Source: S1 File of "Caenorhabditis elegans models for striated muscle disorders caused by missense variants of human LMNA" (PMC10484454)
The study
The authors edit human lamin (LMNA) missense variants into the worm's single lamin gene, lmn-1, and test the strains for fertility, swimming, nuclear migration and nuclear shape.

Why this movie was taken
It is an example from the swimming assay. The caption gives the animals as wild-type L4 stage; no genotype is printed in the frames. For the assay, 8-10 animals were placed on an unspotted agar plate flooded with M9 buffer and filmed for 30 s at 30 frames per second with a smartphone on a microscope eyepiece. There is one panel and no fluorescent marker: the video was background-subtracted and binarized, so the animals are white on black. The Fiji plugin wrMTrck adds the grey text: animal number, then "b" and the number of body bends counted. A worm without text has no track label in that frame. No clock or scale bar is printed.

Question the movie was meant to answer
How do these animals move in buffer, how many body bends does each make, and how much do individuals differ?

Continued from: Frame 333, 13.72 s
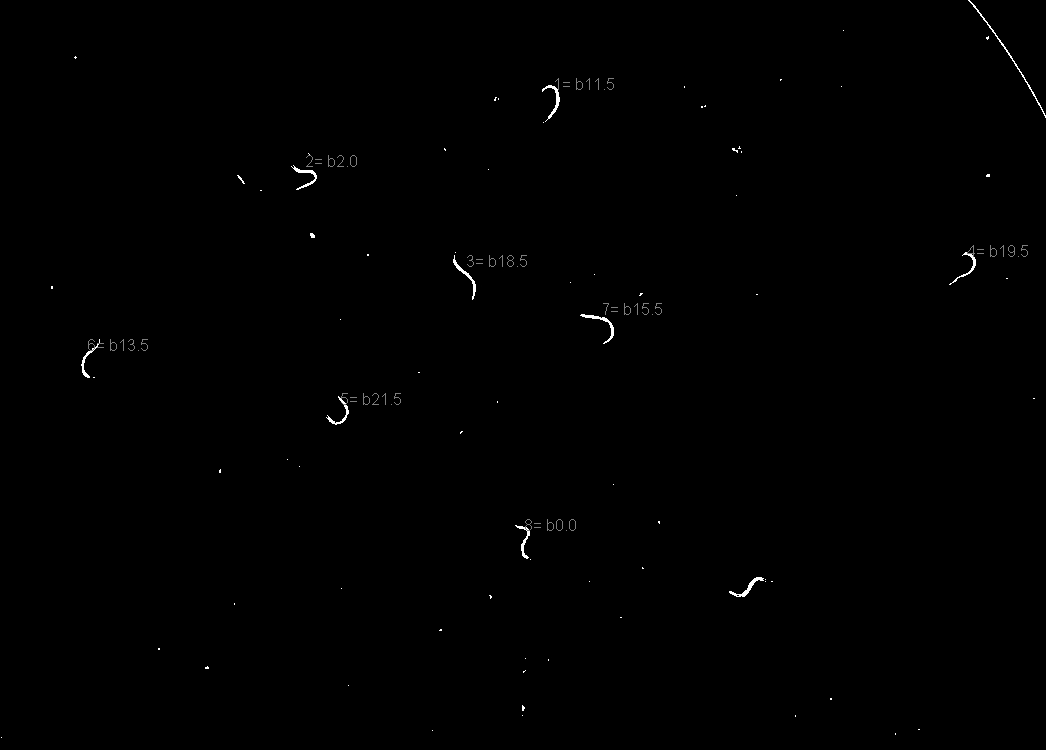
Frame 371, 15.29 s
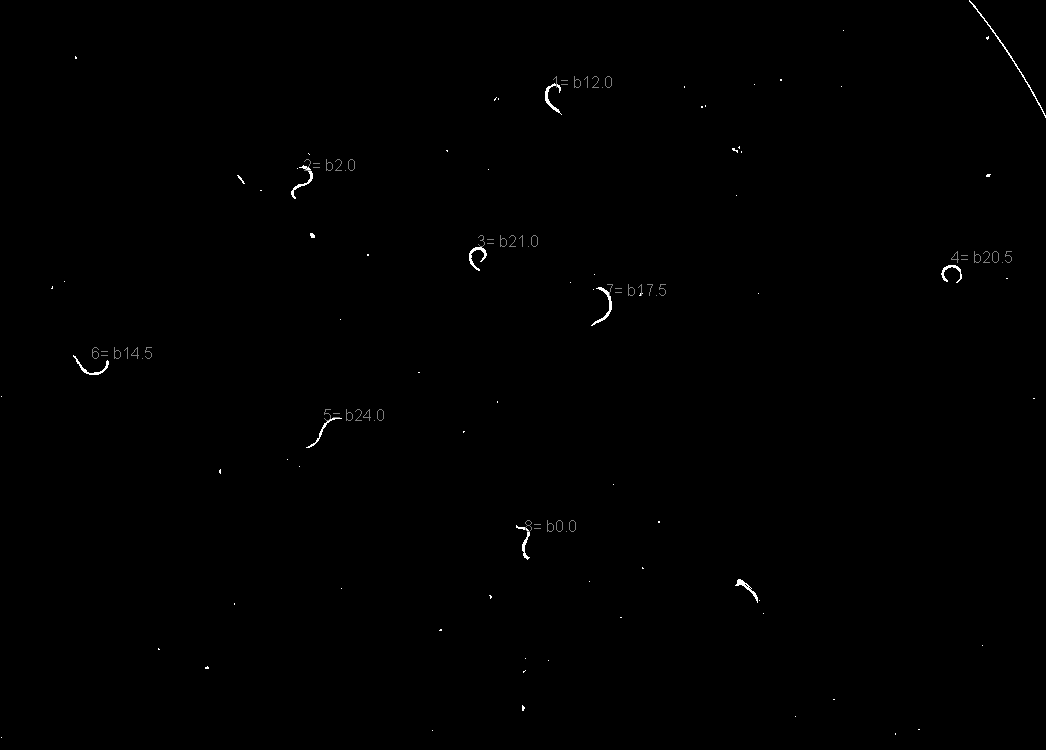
Animal 1 separates a delayed switch from coiling: its muscles hold one hook for about 0.8 s without closing a ring, then straighten and reach the opposite C within about 0.5 s. It gains only 0.5, yet both sides contract strongly. That fits motor-circuit timing, perhaps a prolonged turning command, better than weak muscle.

Animal 4 continues its bout of coils, closing a ring, opening almost straight, then curling nearly shut again for a gain of 1.0. Animal 6 also gains 1.0 around a ring. Animal 3 swaps C for opposite C and back in about 0.6 s, gaining 1.0, before curling up.

Animal 5 returns to the same hooked posture about every 0.58 s, gaining exactly 1.0 each time, and leads at 24.0 with no sign of fatigue midway through the assay.

The unlabelled worm's silhouette stays short for about 0.7 s, briefly collapsing to a compact knot, probably because it folds on itself and tilts out of plane; it then partly re-extends. Animal 2's hairpin loosens into an S as one end counterbends, unscored. Animal 8 is unchanged.

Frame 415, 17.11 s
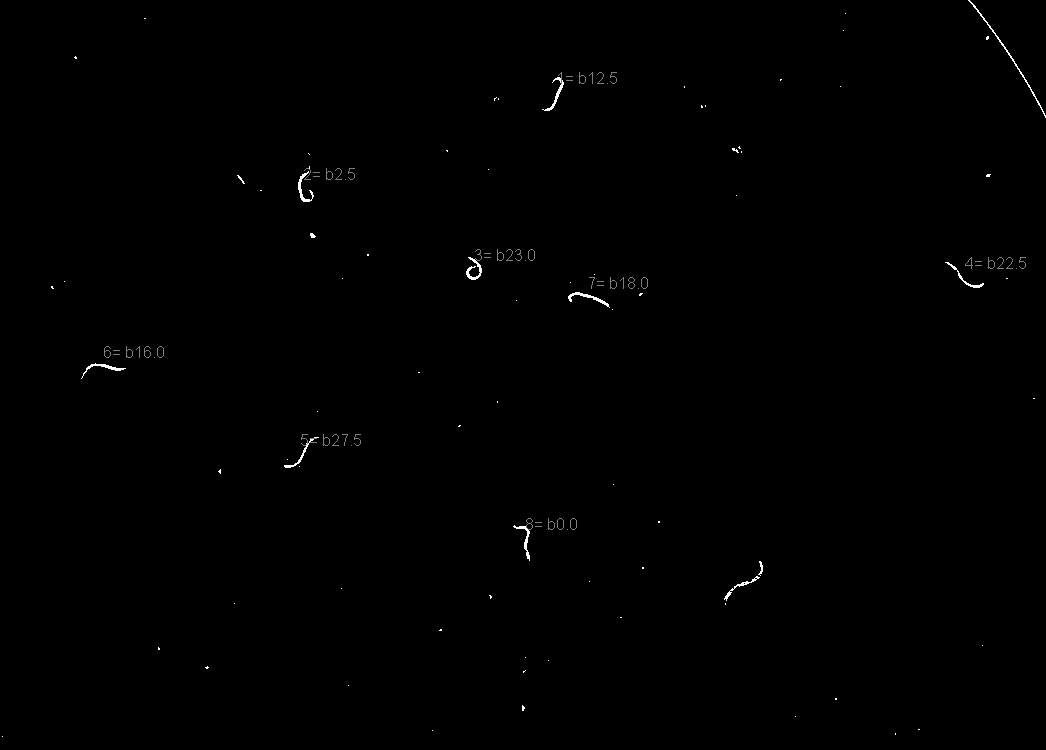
Animal 7's delayed switching now affects both sides of its motor circuit. A deep C first tightens and straightens, then the opposite muscle draws the body into a ring that lasts at least 0.3 s before reopening with its axis turned, for a gain of only 0.5. Touch-evoked omega turns in crawling worms bend ventrally (PMC3614513), so a fixed ventral turn command cannot explain both holds; the swim oscillator probably also lingers at either extreme.

Animal 1 shows another kind of stall: after leaving its hook, it stays almost straight with one end bent for about 0.9 s, its count fixed at 12.5. That looks more like a brief lapse in rhythmic drive than a turn.

Animal 5 makes seven dorsal–ventral reversals, with cycles of about 0.58 s, and gains exactly 3.5, so its lead at 27.5 rests on real bending. Animals 3 and 4 gain 2.0 despite coiling. The unlabelled worm re-extends, closes into a ring for about 0.3 s, then opens and bends freely. Animal 2 slowly replaces its S with a hook; animal 8's lower bend relaxes slightly, unscored.

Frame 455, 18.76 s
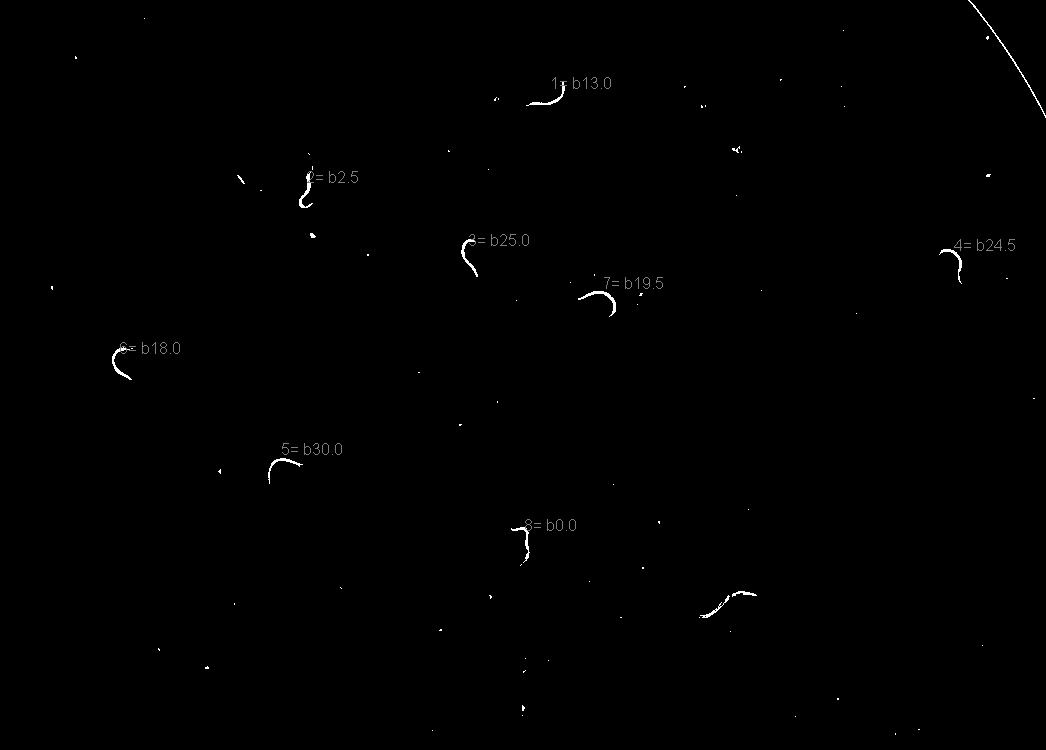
Animal 5's swim oscillator is now switching sides crisply. Its dorsal and ventral muscles trade bends about every 0.3 s, and each reversal earns exactly 0.5, so its lead at 30.0 reflects real alternation. The unlabelled worm reverses slightly faster, about every 0.25 s, uncounted.

Animals 3 and 4 refine the coiling story. Animal 3 leaves one ring, bends the opposite way and closes another about a second later; animal 4 forms near-closed or closed rings 0.8 s apart. Each still gains 2.0. Coiling can thus be an exaggerated stroke within a continuing, slower rhythm, not always a turn that interrupts it as I first proposed. Inhibition that would end the bend probably arrives late.

Animal 1 gains only 0.5: its bend passes slowly from one end of the body to the other, the body straightens, and it hooks again toward the same side, so its muscle cycles but the opposite side barely takes over. Animals 6 and 7 reverse fully, 7 taking roughly 0.8 s per cycle.

Animal 2 loosens into a hooked S, unscored, and animal 8 only flexes its lower end slightly.

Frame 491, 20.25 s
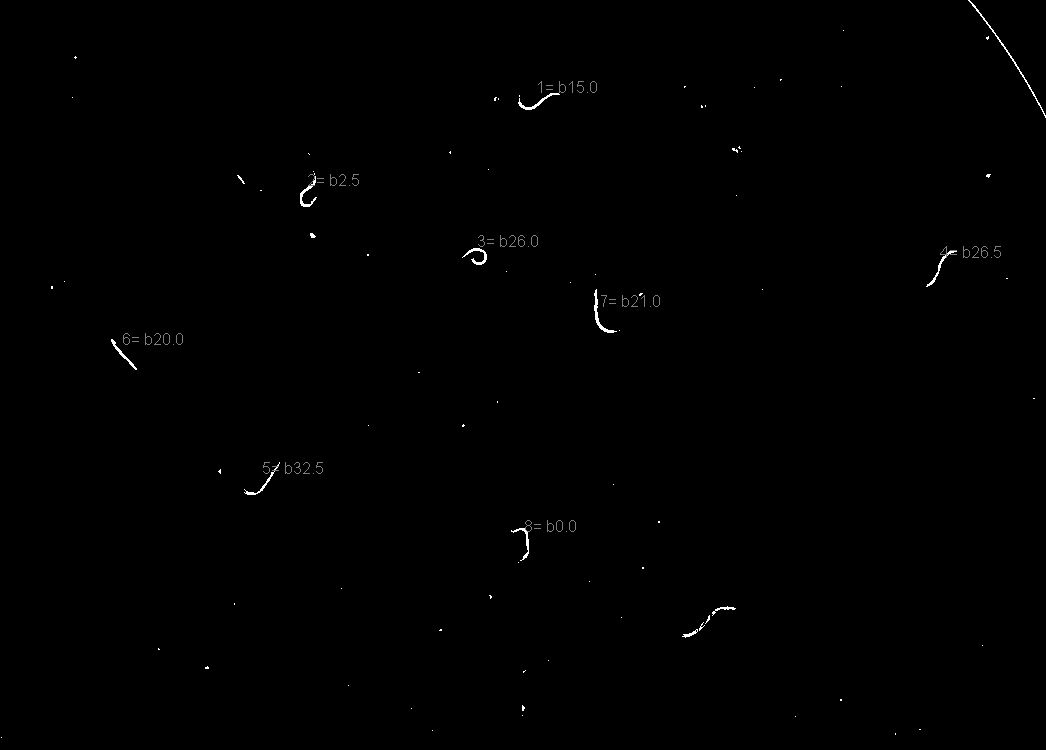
The swim oscillators differ here mainly in how far each bend runs before the opposite muscle takes over. Animal 3 closes a ring, reopens, counterbends and closes another about 1.1 s later, for one cycle and a gain of only 1.0. The unlabelled worm alternates two much shallower postures about every 0.25 s for three full cycles, near 2 per second, and advances as it does so. That link between deep bends and slow cycles fits the idea of late inhibition. It also means the assay misses what may be its fastest swimmer.

Animal 1 recovers, reaching opposite bends in a cycle of about 1 s and gaining 2.0, so its recent one-sidedness was a lapse in drive rather than a failed muscle side. Animal 7 nearly closes a ring, then reverses fully but slowly, about 0.9 s per cycle. Animal 5 gains 2.5 and still leads at 32.5, although one of its bends lingers slightly.

Animal 2 holds its hook with little change, and animal 8 curls its lower end a little further; neither scores.

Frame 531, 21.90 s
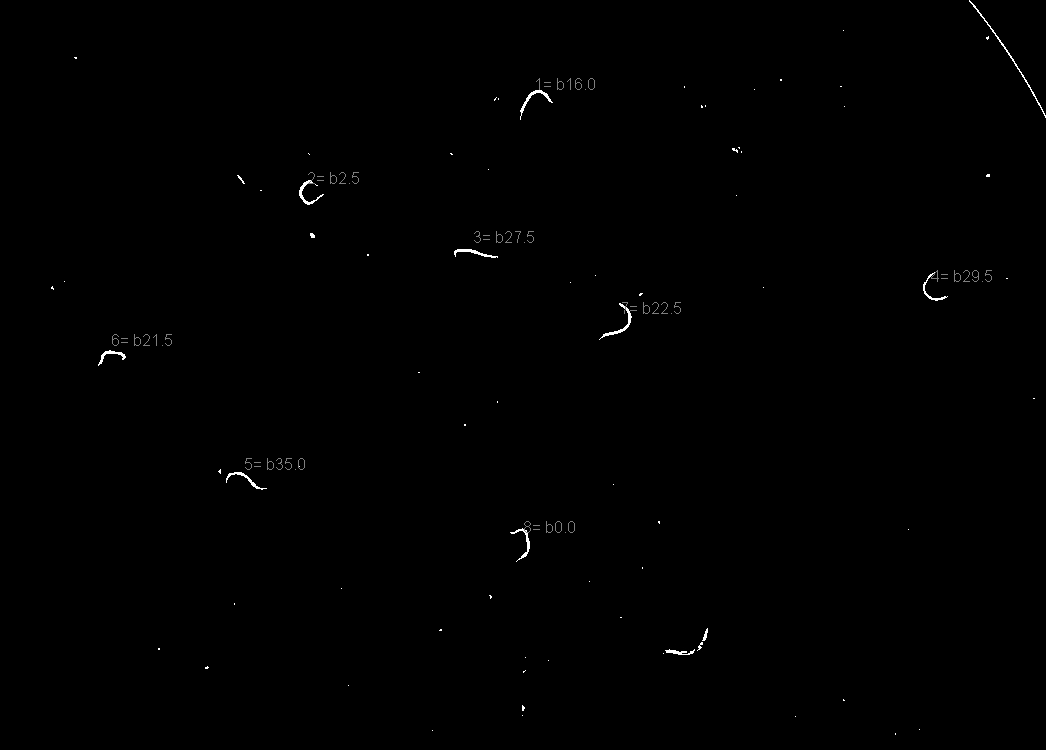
Animal 4's motor circuit has recovered from its bout of coils: its muscles take the body from a deep C to the opposite C and back in just under 0.6 s, earning exactly 1.0. Its gain of 3.0 overall (about 1.8 per second) is the highest among the counted worms. Because these bends are deep yet fast, bend depth alone cannot explain slow cycles, as my last note suggested. Time spent before the opposite muscle takes over probably matters more.

Animal 1 supports this, holding and tightening one arch for over half a second and gaining only 1.0. Animal 6 pauses almost straight, then in a fold; animal 3 uncoils and curls again. Each gains 1.5.

Animal 5 reverses about every 0.3 s and leads at 35.0, with no fatigue evident. The unlabelled worm holds its half-second cycle throughout, so its rate of about 2 per second is sustained, faster than any counted swimmer here.

Animal 2 slowly closes its hook into a C, and animal 8 barely changes; neither scores.

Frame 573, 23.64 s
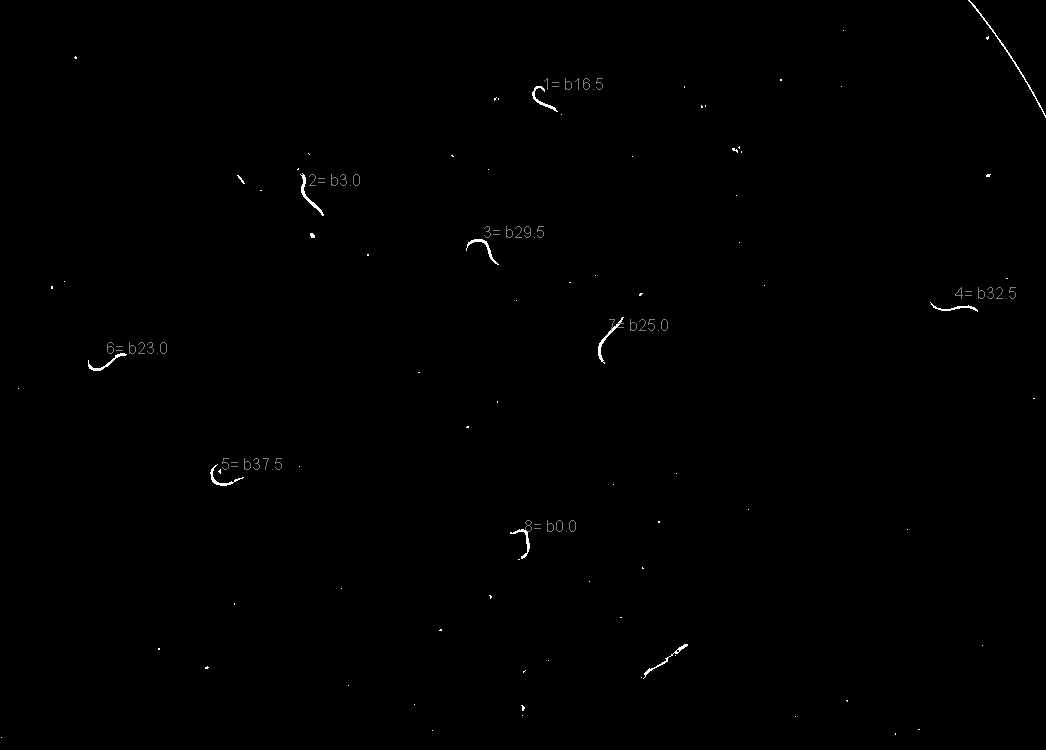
Animal 1's motor circuit now repeats the late switch: its muscles close a ring for about 0.5 s, open to a hook, then close another ring about 1 s after the first. It earns only 0.5, with no clear opposite C between them. As the body uncoils fully enough to re-form the ring, muscle is contracting strongly and the problem is again probably inhibition or opposite-side drive arriving late.

Animal 7, which coiled repeatedly earlier, now swaps C for opposite C about every 0.4 s and gains 2.5. Animal 5 reverses about every 0.33 s and leads at 37.5. Animal 6 holds one U for about half a second before resuming.

Animals 3 and 4 show that scores need checking against posture. Animal 3 gains 1.5 while its body lies nearly straight, counts without real bending, whereas 4's 3.0 matches full C-to-opposite-C cycles of about 0.53 s.

The unlabelled swimmer keeps its half-second cycle for about another second, then slows as its bends become shallow and its silhouette shortens, perhaps partly by tilting. Animal 2 slowly unfolds from its C into a shallow S, gaining 0.5 without rhythm; animal 8 barely changes.

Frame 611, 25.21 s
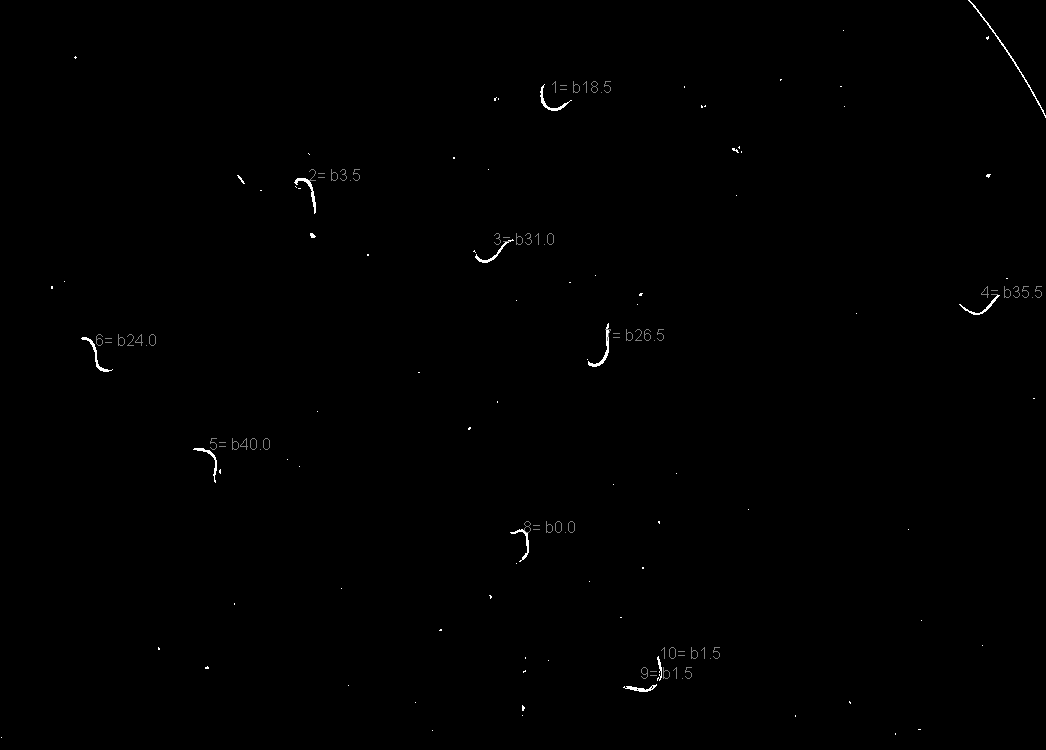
Animal 6 now has a slow but regular swim oscillator. Its muscles carry the body from a deep U through an S and a shallower arch, then back to the U in about 1.1 s, gaining exactly 1.0. Its low score here thus reflects a slow cycle, not a stall or turn. The deeper bend on one side is probably held longer by its motor circuit.

The ninth worm is finally tracked, but its broken silhouette receives two labels, 9 and 10, supporting the earlier explanation for its absence. Both gain 1.0 as the body returns to the same L in about 0.54 s, so this is one fast swimmer scored twice.

Animals 4 and 5 match that cycle closely. Animal 5 reaches 40.0 with no clear fatigue, and 4's gain of 3.0 comes from six full reversals. Animals 3 and 7 alternate more slowly, and 1 regains 2.0.

Animal 2 slowly rebuilds its hook, gaining 0.5 without rhythm; animal 8 is unchanged.

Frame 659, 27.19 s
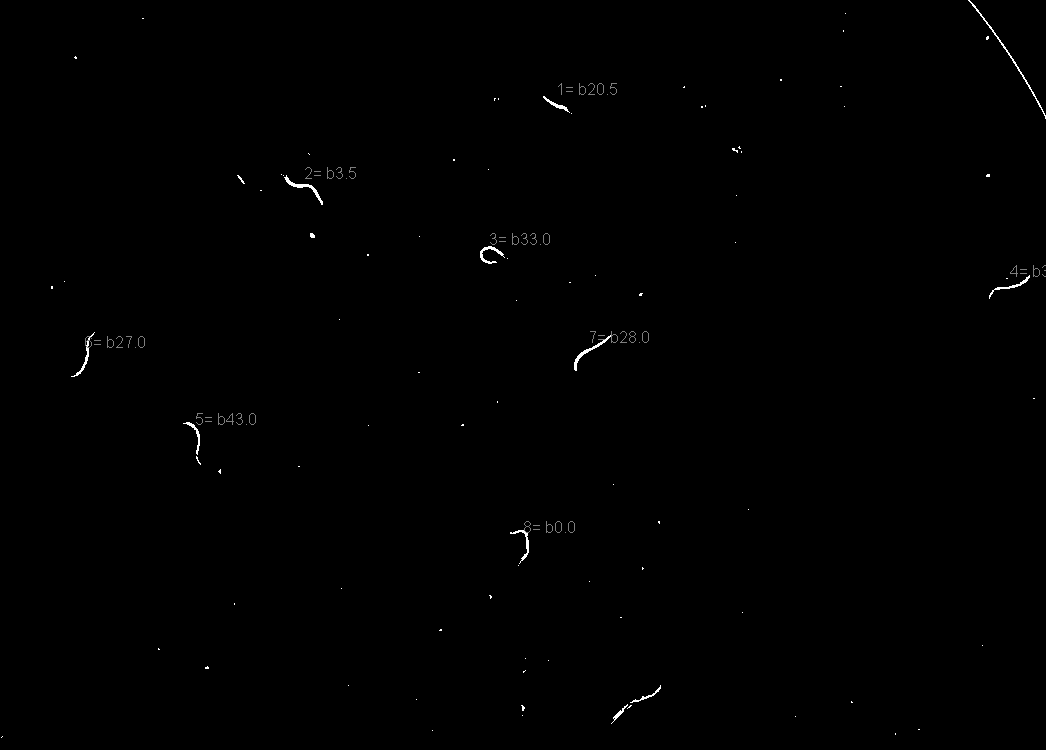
Animal 5's swim oscillator still runs evenly after 27 s of swimming. Its dorsal and ventral muscles swap dominance about every 0.33 s, and each C-to-opposite-C switch earns exactly 0.5, so its lead at 43.0 reflects real bending. That is about 1.5 per second, slightly slower than its best stretches but little evidence of fatigue.

Animal 3 takes about 1 s per cycle, then tightens into a ring with its count held at 33.0. Animal 7 lingers in a hook, then in the opposite hook, before reversing within about 0.33 s, again delayed switching rather than weak contraction.

Animal 6 coils, then swaps sides about every 0.3 s and gains 3.0 overall. Its slow regular cycle does not persist, so one animal's oscillator can nearly double its pace within seconds. Animal 1's silhouette shortens sharply, probably by folding or tilting out of plane.

Animal 2 tightens its hook almost into a ring, then counterbends that end within about 0.7 s, unusually quick for it yet unscored. The ninth worm keeps swimming after both its labels vanish; animal 8 is unchanged.

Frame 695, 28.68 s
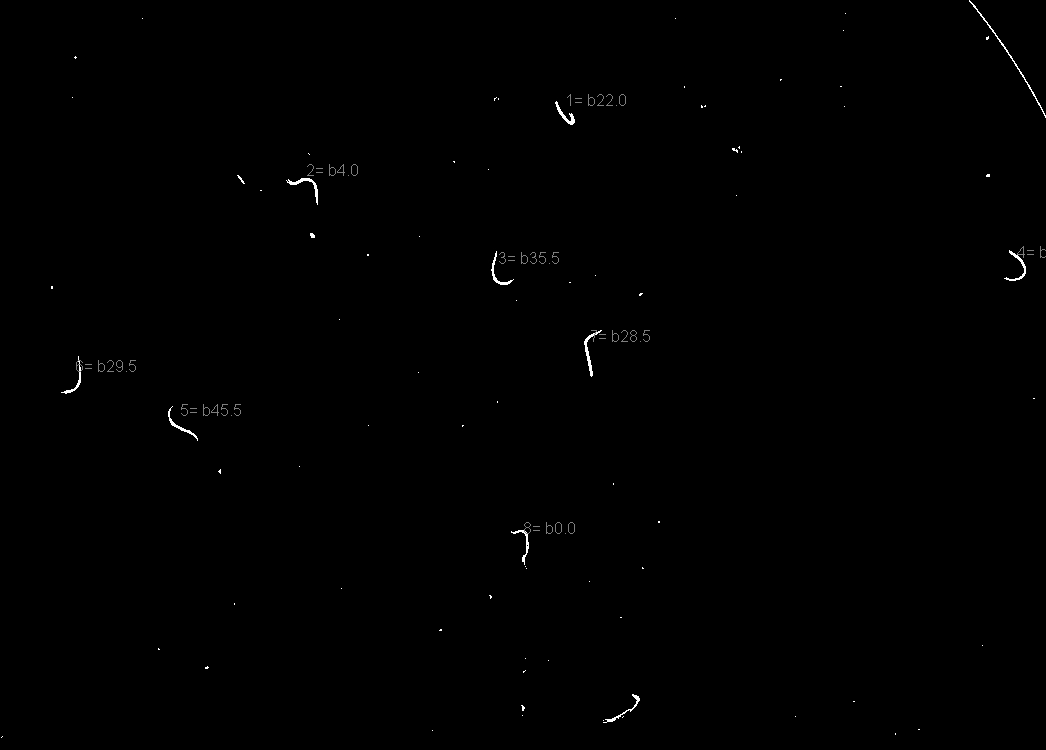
Animals 3 and 5 still alternate briskly, with no sign of muscle fatigue. Animal 3 opens its ring, counterbends and settles into a cycle of about 0.6 s, while animal 5 switches sides about every 0.3 s; each gains 2.5. Animal 4 also reverses about every 0.3 s, its count cut off at the field edge.

Animal 7's circuit is late again: its muscles hold a near-ring, then a hook to the same side for about 0.75 s, gaining 0.5. Animal 1 re-extends, supporting a fold or tilt, but stays shallowly arched before hooking the other way. Animal 6 gains 1.0 while nearly straight, probably overcounted, then reverses fully.

Totals run from 45.5 (5, about 1.6 per second) through 35.5 (3), 29.5 (6), 28.5 (7) and 22.0 (1) to 4.0 (2, still reshaping slowly) and 0 (8, flexing only its lower end). In these wild-type animals, the spread probably reflects motor timing and behavioural state more than muscle strength, so small lamin effects would need many worms. The ninth still swims, uncounted.

